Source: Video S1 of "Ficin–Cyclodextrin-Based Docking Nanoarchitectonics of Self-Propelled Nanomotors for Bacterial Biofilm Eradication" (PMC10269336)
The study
The authors build two-faced particles about 0.4 µm across and test them on Staphylococcus aureus biofilms. One face is platinum, which splits hydrogen peroxide into water and oxygen; the other is porous silica loaded with the antibiotic vancomycin and capped with the protease ficin.

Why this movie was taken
It puts the particles together with bacteria under the microscope, after particle tracking in buffer alone. Particles (1 mg/mL, vancomycin tagged with rhodamine B) and 0.15% hydrogen peroxide were incubated with S. aureus strain Sa240 in a microfluidic slide. Confocal time-lapse, 10 min, 11 frames (about 1 min apart if evenly spaced; not stated). Single field, no scale bar or clock. Green: particles (spherical shapes, seen as aggregates at this resolution) and, per the caption, also bacteria. Red: matrix polysaccharide, labelled with a fluorescent dextran. The methods describe a preformed 6 h biofilm; the caption says planktonic cells. No unfuelled control is shown.

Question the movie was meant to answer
How do the particles behave over time among S. aureus cells when peroxide is present?

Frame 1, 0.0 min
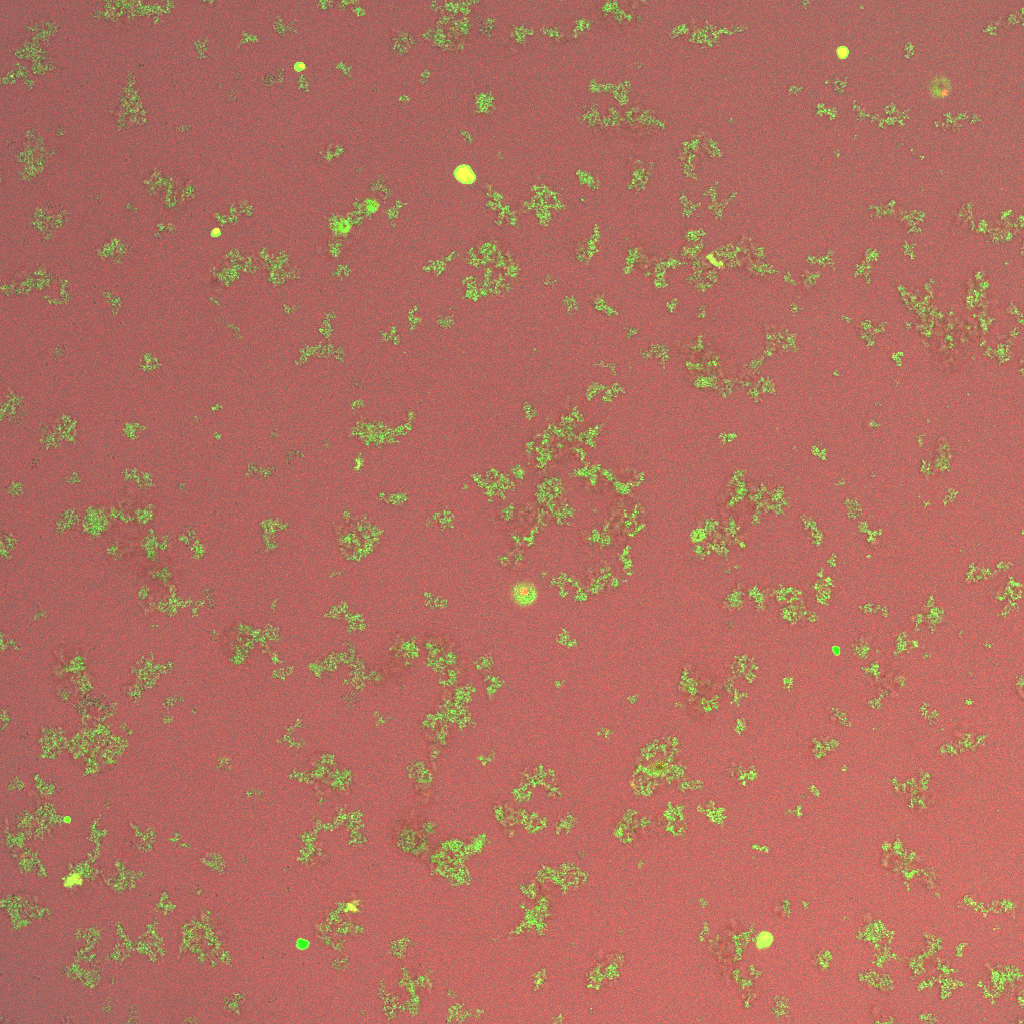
Staphylococcus aureus is non-motile and divides into grape-like clusters, held together in biofilms by polysaccharide, protein and extracellular DNA. Here small, irregular, grainy clumps, most likely of cocci, lie scattered with open fluid between them, so the population looks like early or loosely attached aggregates rather than a confluent biofilm. The dextran signal fills the whole field instead of outlining the clumps, so it shows no distinct matrix shell.

About a dozen compact, bright, rounded bodies are probably particle aggregates, since single 0.4 µm particles would be hard to resolve. Several carry signal in both channels, which could include rhodamine-tagged vancomycin. Some lie free and others touch clumps; blurred, ringed ones probably sit off the focal plane. Because bacteria and particles share a channel, these identities stay tentative.

Platinum on one face should split peroxide and push the particle, while ficin digests matrix protein and uncaps the pores to release vancomycin, which blocks cell-wall synthesis by binding D-Ala-D-Ala. S. aureus catalase also consumes peroxide, so the cells may compete for fuel. The movie asks whether particles move among, or gather at, the bacteria; vancomycin usually kills over hours, so ten minutes can hardly test killing. One frame cannot show motion.

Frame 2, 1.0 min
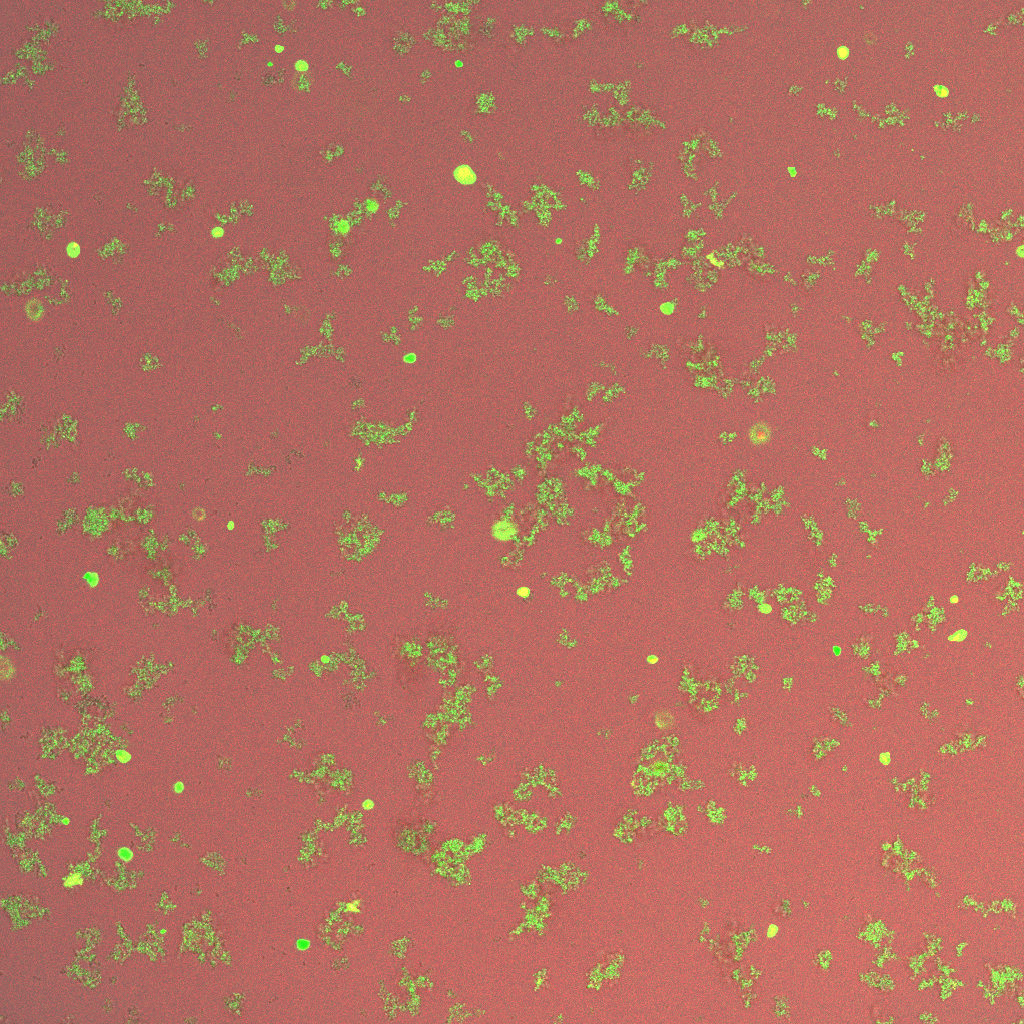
Particle aggregates are arriving among the bacteria, probably mostly by settling from the fluid above. In about a minute the compact bodies lying clear of the clumps have more than tripled, from 8 to 29. Two that were blurred and ringed are now sharp at almost the same spots, as expected if they sank into the focal plane, while new ringed ones appear elsewhere. Most block transmitted light, as dense silica and platinum should and the cocci do not, which supports their identity. Aggregates several cocci wide should sink far faster than single 0.4 µm particles. Peroxide-driven motion or flow could also deliver some; frames a minute apart cannot separate these.

Nearly all bodies already in focus have not moved, so those aggregates show no clear propulsion; clumping may cancel the thrust of differently oriented platinum faces, or they may be stuck to the surface. Newcomers lie both against clumps and in open fluid, with no obvious preference for cells.

The bacterial clumps stay where they were, which fits surface-attached aggregates better than freely floating cells. One is not rigid: a lobe of a large clump that reached across to a neighbouring clump has swung back toward its own base, so part of it is a flexible flap of cells, probably moved by the fluid. No cells visibly disperse.

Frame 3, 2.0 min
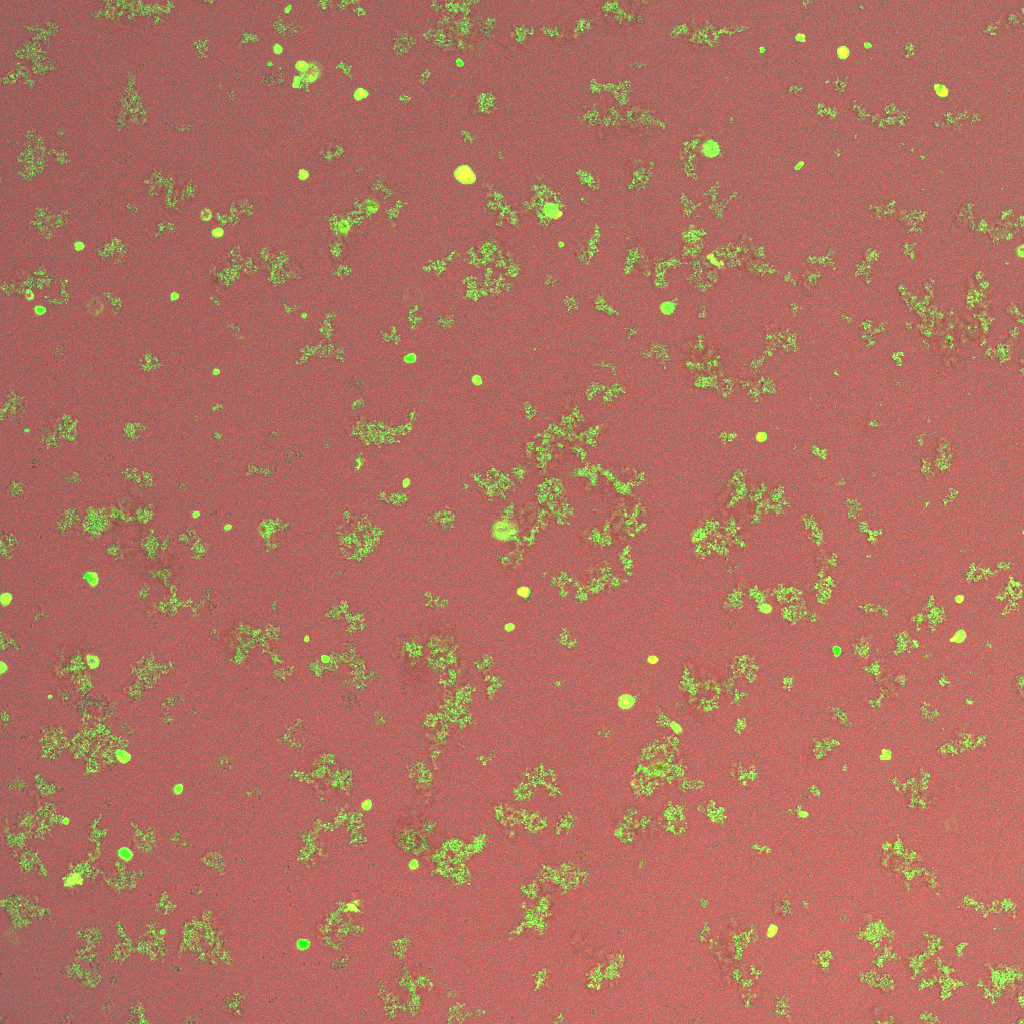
Particle aggregates keep sinking onto the layer of bacteria, and settling now has stronger support: at least four bodies that were blurred and ringed a minute ago are sharp at, or within about a body width of, the same places. Such near-vertical arrival is what gravity predicts; sustained sideways propulsion or strong flow should have displaced them further.

Newcomers again land in open fluid as well as on cells. Two large ones now sit on or against bacterial clumps, and near the upper edge others have joined an existing aggregate, so particles also pile onto one another. Chance landing could explain both.

Most landed aggregates stay put, but a few small free ones have shifted by about a body width or turned. They are therefore not all firmly stuck; Brownian jostling, drift or weak peroxide-driven thrust could each move them this little.

The staphylococcal clumps hold their outlines even where particles touch them, so no matrix breakup is visible.

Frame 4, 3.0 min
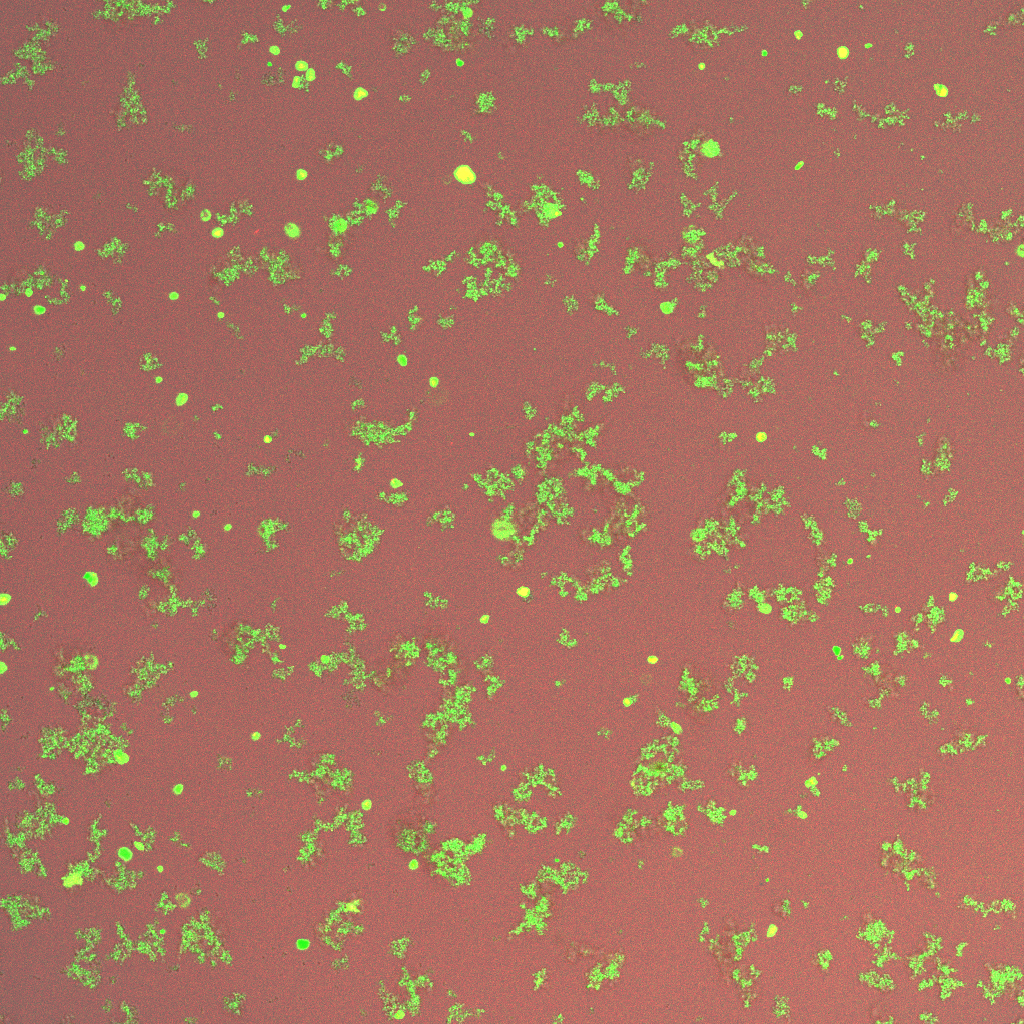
The staphylococcal clumps have brightened in a single step: their signal is about a third higher than a minute ago across the whole field, while the dextran background has dropped by about an eighth. Growth or gradual uptake should not act so abruptly and evenly. A changed imaging setting is likely, and a small focus shift toward the surface is possible, although cell detail in transmitted light is no sharper; dye reaching the cells cannot be excluded. The step is therefore no evidence of a bacterial response.

Particle aggregates keep arriving: bodies clear of the clumps rise from 54 to 75, and a blurred one within an aggregate pile is now sharp. Loose bodies that can be matched have mostly shifted the same way, five of six by up to about a body width and a half, so a slow drift of the fluid probably acts alongside settling. Independent peroxide-driven particles, or Brownian motion, should scatter in different directions, but so few cannot settle this. Most aggregates stay put beside them, so adhesion probably varies.

The clumps themselves do not drift, which supports surface attachment. The flexible lobe of one large clump has swung out again and bridges to its neighbour as it did at the start, then remains joined at its base, so cells hold together while bending. No breakup is visible.

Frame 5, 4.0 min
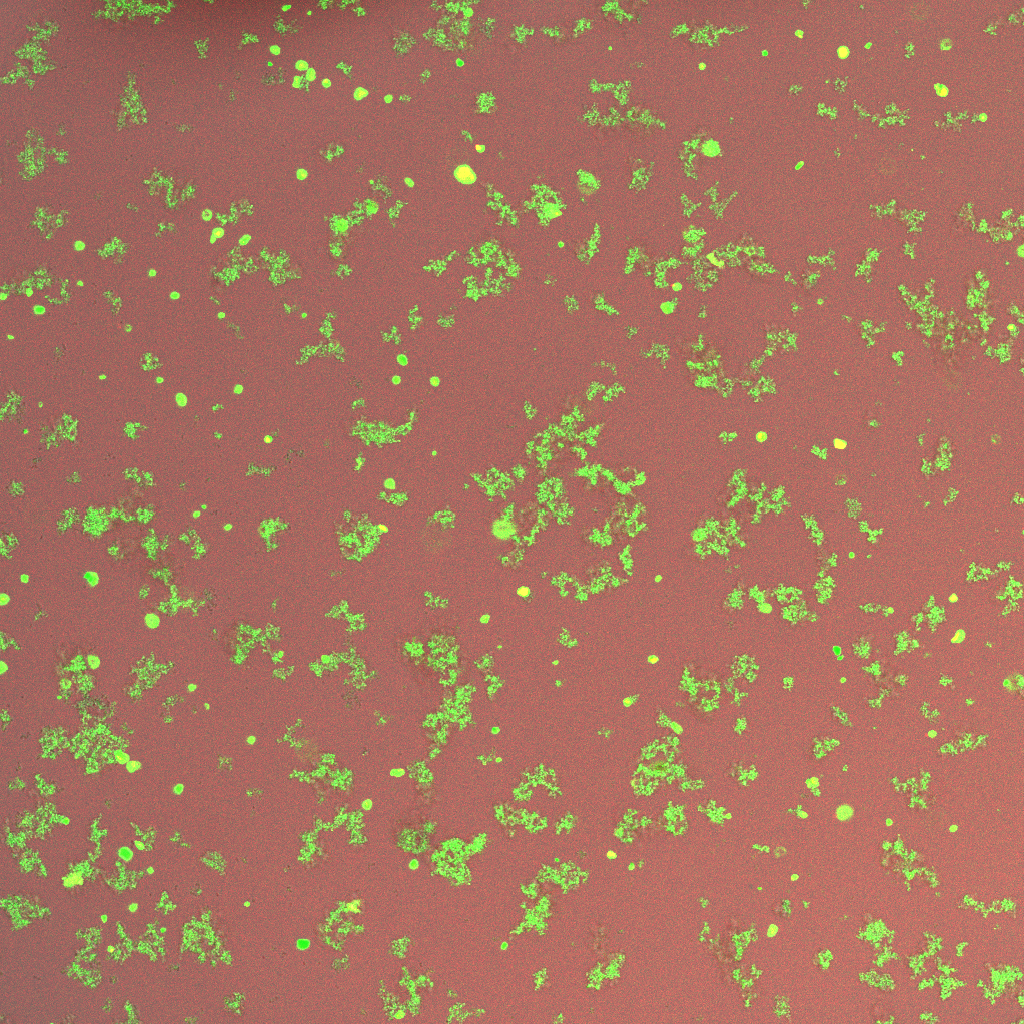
Particle aggregates keep raining onto the bacteria: bodies clear of the clumps rise from 75 to 105. Large rounded ones now lie in open fluid where there was none, one has landed against a clump edge, and another touches an aggregate already attached to a clump. New hazy ones have appeared, so the supply from above continues.

A few loose bodies, including a large one, have vanished, with possible matches several body widths away. Matched movers again shift mostly the same way as a minute ago, which suits shared drift better than independent propulsion, though identities are uncertain.

A dark, smooth-edged shadow has appeared at the upper border. It could be an oxygen bubble above or just outside the field, the first possible sign of peroxide breakdown; platinum or staphylococcal catalase could produce it. The clump beneath stays put.

Most staphylococcal clumps are unchanged, and their raised signal from the last step persists. The flexible lobe of one large clump has let go of its neighbour clump and folded back against the rest of its own clump. It had reached across at 0 and 3 min, so this is a repeated swing of a loosely anchored flap, probably moved by fluid, and not evidence of ficin digestion.

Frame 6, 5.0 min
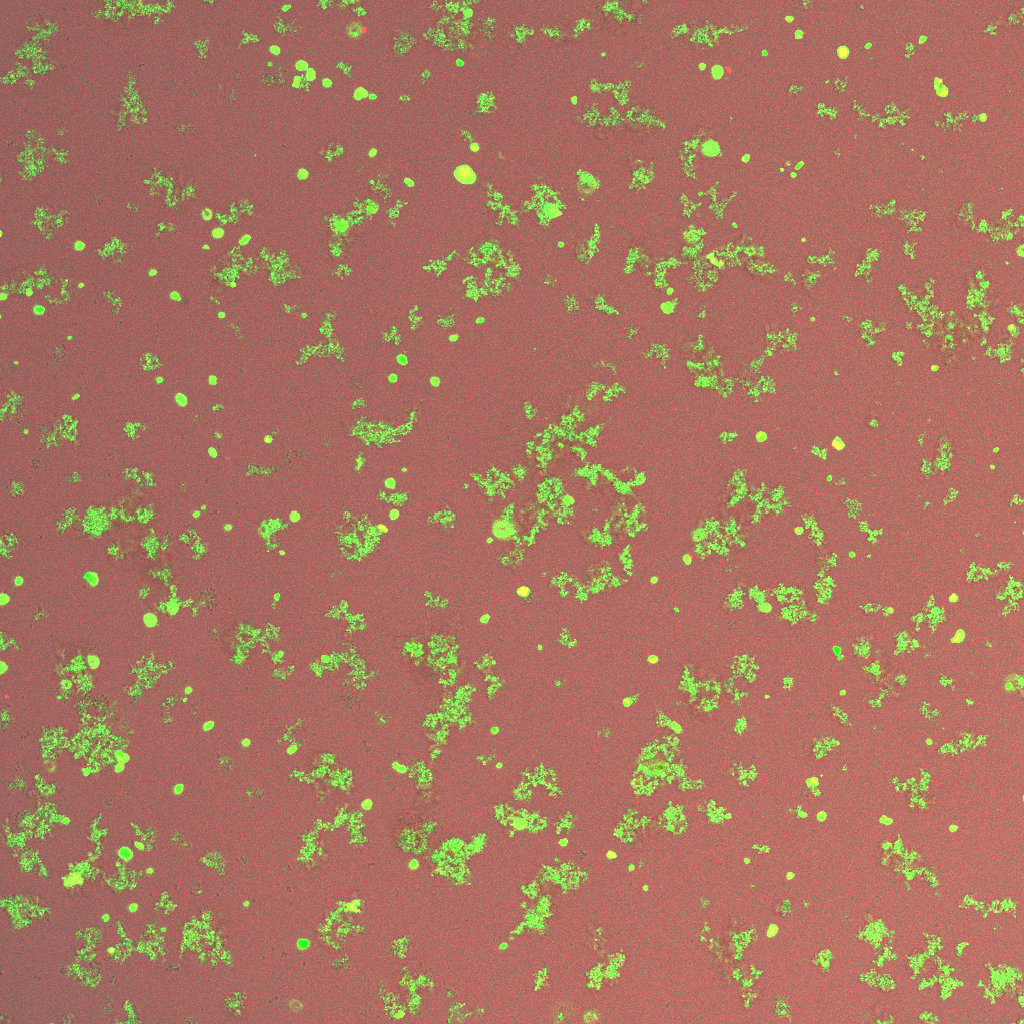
Particle aggregates are still settling onto the staphylococci while the same weak drift carries loose ones. A large hazy body in open fluid has probably become the smaller, sharp one about a body width away, as expected if it sank while drifting. Many other loose bodies have shifted slightly the same way, which supports flow over independent propulsion.

New arrivals lie within or against several clumps, including the central one, but also in open fluid, so selective attraction to cells remains unsupported. Some newcomers have a dextran-channel fringe on one side; if the channels were scanned in sequence, this more likely reflects movement between scans than a matrix coat.

The shadow at the upper border has gone, so whatever cast it was transient. An oxygen bubble that moved or detached remains possible, but so does passing debris, which weakens it as evidence of peroxide breakdown.

The bacterial clumps keep their outlines and places, including those with particles in contact, so no ficin-driven dispersal is visible.

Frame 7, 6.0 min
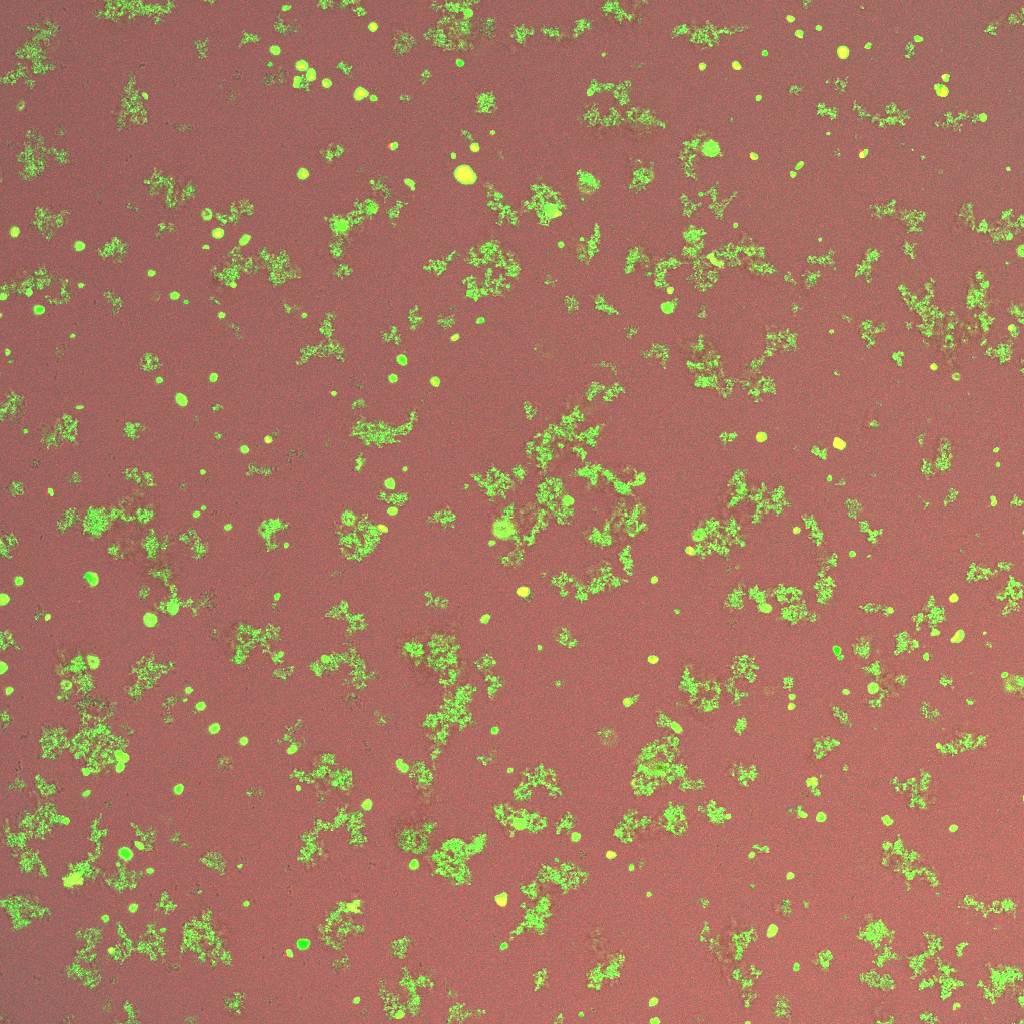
Particle aggregates are still sinking onto the staphylococci, but the sideways drift has reversed. Nearly all the loose bodies that can be matched, 12 of 13, have shifted the opposite way to the previous minutes, by up to about two body widths. A reversal shared by bodies all over the field is what sloshing or back-and-forth flow would give; independent peroxide-driven particles should not turn together. Peroxide breakdown could still drive such flow through bubbles or convection, and weak thrust is not excluded.

A hazy body near the upper border now looks smaller and sharp a body width or so along, and another that was hazier a minute ago has probably done the same. Both had dextran-channel fringes pointing in the direction they then moved, and these are now largely gone. That supports motion between channel scans, with the bodies slowing as they landed, rather than a matrix coat.

New arrivals include a large body in open fluid and others on or against clumps, so preference for cells remains unsupported. Bodies clear of the clumps rise from 135 to 160, and most landed aggregates have stayed put. The staphylococcal clumps keep their outlines, including where particles touch them, with no visible ficin-driven dispersal.

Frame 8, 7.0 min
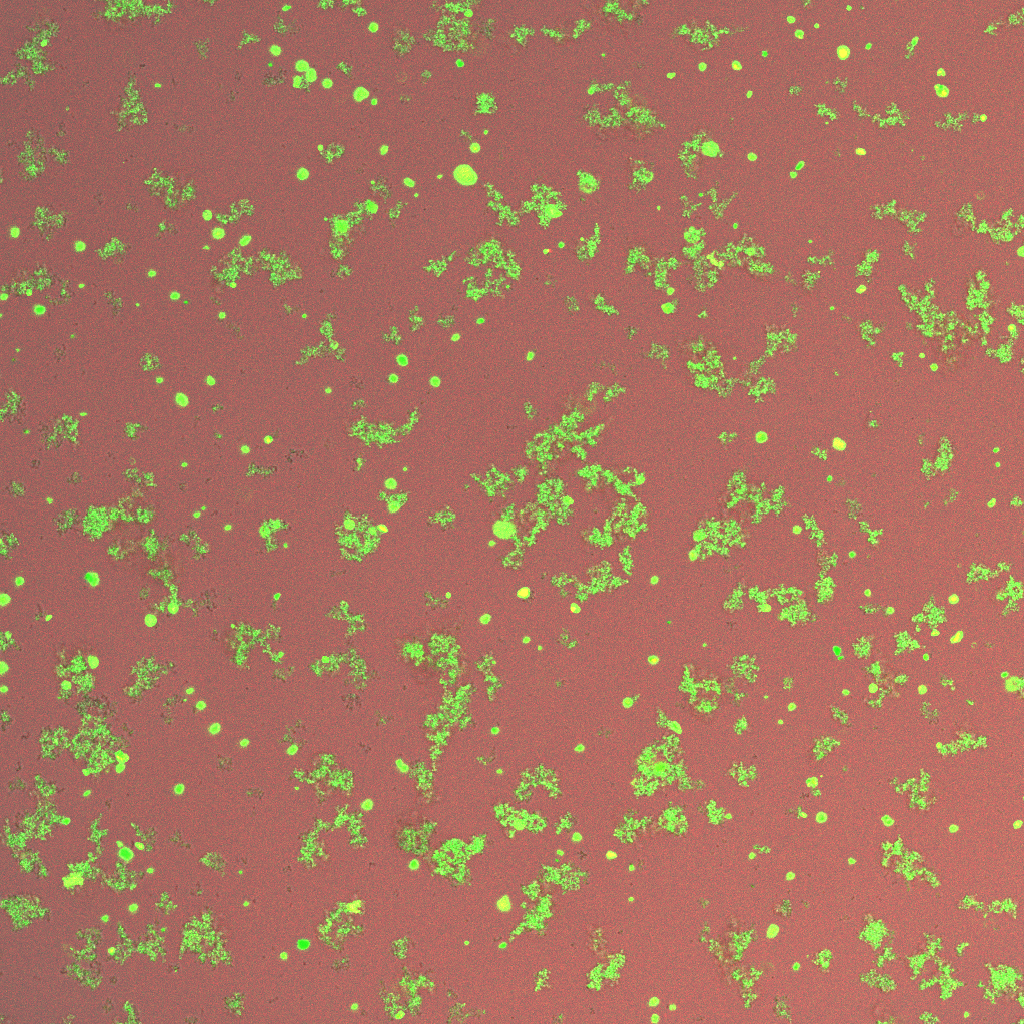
Particle aggregates keep reaching the layer of staphylococci, and the sideways flow has reversed once more: 13 of 16 loose bodies that can be matched have moved back the way they drifted before 5 min. Swinging flow explains a shared, repeatedly reversing shift better than propulsion does. New compact bodies lie in open fluid, and a faint ringed one has appeared beside a clump, probably still sinking. The total clear of the clumps has barely changed, so net accumulation has slowed, although most landed aggregates hold their places.

Two bodies that lay beside small clumps have moved into contact with them. The flow could have carried them there, so this is not evidence of recruitment, but it shows that cells also collect particles that arrive sideways.

Many aggregates, including a large stationary one, have lost much of their dextran-channel signal. The large one dimmed at 5 min and had recovered by 6 min, so a small focus or signal change is more likely than release of rhodamine-vancomycin, which should not come back. Clumps on one side of the field look dimmer while those on the other look brighter, as a slight tilt or focus shift would give.

The bacterial clumps remain anchored, with no visible ficin-driven breakup.

